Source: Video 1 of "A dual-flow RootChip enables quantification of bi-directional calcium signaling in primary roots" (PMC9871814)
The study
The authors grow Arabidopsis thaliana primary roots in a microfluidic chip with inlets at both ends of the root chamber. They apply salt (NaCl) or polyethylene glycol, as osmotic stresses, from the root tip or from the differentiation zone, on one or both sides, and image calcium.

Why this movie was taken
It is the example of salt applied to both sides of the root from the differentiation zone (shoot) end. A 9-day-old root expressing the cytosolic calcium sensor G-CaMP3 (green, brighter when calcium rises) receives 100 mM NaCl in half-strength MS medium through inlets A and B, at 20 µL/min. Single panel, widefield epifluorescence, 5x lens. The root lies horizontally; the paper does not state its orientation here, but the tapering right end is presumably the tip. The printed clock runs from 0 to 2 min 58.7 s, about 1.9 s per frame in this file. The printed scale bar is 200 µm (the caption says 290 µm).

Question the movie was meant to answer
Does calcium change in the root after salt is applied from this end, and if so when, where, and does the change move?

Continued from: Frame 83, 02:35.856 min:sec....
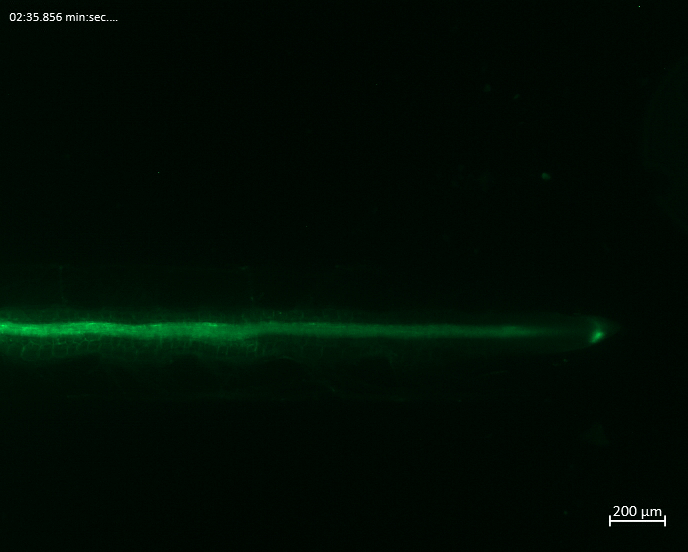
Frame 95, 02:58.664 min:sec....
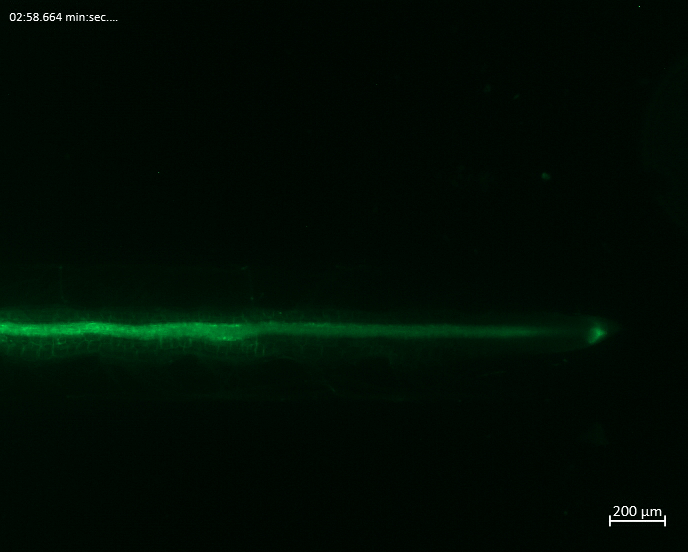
The outer cells have largely returned to low calcium, while the shootward inner root keeps gaining signal. G-CaMP3 climbs gradually in the stele, most at about 700-860 µm (printed scale), where it ends some 70% above rest, and its bright strands now reach about 860 µm instead of 770. Vascular or neighbouring inner cells are probably raising calcium later and more lastingly than the surface cells, as would fit sodium or a relayed signal working inward. Salt also makes root cytosol more alkaline within minutes in other work [PMC9960406], and G-CaMP3 brightens with pH, so part of this slow gain may not be calcium. The steady thin outlines beside the stele make a large focus shift less likely. Beyond about 860 µm the stele stays dim, close to where the first outer response stalled. Salt exposure or the cells' maturity may set this shared limit.

At the cap, the response is sustained rather than brief: the bright area keeps widening toward the root axis as its brightest point settles slightly, so calcium is passing into further cells while the first ones hold theirs. The transient on the stele margin behind the cap has ended. By the end, no visible outer-cell wave has linked the shootward zone to the tip.

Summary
Arabidopsis root cells keep cytosolic calcium low by pumping it out, so salt-triggered channel opening can produce a rapid signal. Here the root looked at rest at 0-2 s. Shootward outer cells, probably epidermis and cortex, began raising calcium at about 8-15 s and reached half of their rise at 25-29 s. Cells from 300 to about 880 µm (printed scale) then rose almost together at 31-34 s on both flanks. The first transient peaked at 32-40 s and faded by about 57-60 s, first where it began, probably as pumps outpaced entry. Calcium then crept up again, steepened from about 83 s, and made a second rise that peaked near 108 s, larger than the first over most of the zone. On one flank it drew in new cells at 950-1,250 µm, which peaked 10-15 s later. It faded by about 2:23. The shootward stele gained signal later and kept it, with its bright part ending near 860 µm. The cap responded twice on its own: from about 23 s at one outer edge, and from about 2:00 at the opposite edge, each time spreading inward to the axis. The first cap response recovered by about 1:45, while the second still lasted at the end. A few cells on the stele margin about 300 µm behind the cap made a separate transient near 2:20.

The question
The movie answers most of it. Calcium rises after salt is applied, first in outer cells at the shootward end, then, after a delay of several seconds, nearly at once over the next 600 µm. Movement at about 30-40 µm/s fits only the first 200-300 µm; beyond that the spread was roughly 200 µm/s or faster, too quick to resolve at one frame per 1.9 s. It stopped near 880 µm, and only the second rise crept on to about 1,250 µm, on one flank. No continuous outer-cell wave reached the tip, although the cap was active from 23 s. A companion root given medium alone through the same inlets showed no rise, so flow by itself is an unlikely cause. The frames do not show when salt reached each cell, so advancing solution and a fast cell-to-cell signal remain unseparated.

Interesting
The cap lights edge first and axis later, from one side and then, about 97 s afterwards, from the other. Salt reaching the two sides of the tip at different times, then acting inward, would explain this. I am fairly sure of the pattern, but not its cause. In other work, NaCl raised calcium in the columella only after about 12 min [PMC7503278], so this is unusually early. A tracer dye at the tip would test the idea.

Most outer cells respond twice, about 70 s apart. Refocusing is unlikely, because signal summed across the whole root width rose and the tipward stele stayed equally sharp. A companion root with salt on one side made a single outer-cell transient, so a second rise is not a general rule. Continued sodium entry or water loss might reopen channels. Comparing NaCl with iso-osmotic sorbitol, using a ratiometric sensor, would separate these.

Outer cells and stele share a limit near 860-920 µm. In the one-sided companion root the response reached to within about 400 µm of the tip, so the limit probably reflects salt exposure or the state of this root rather than a fixed cell type. The late stele gain may be calcium, or partly alkaline pH, which salt produces in roots [PMC9960406] and which also brightens G-CaMP3. A pH sensor in the same cells would tell.

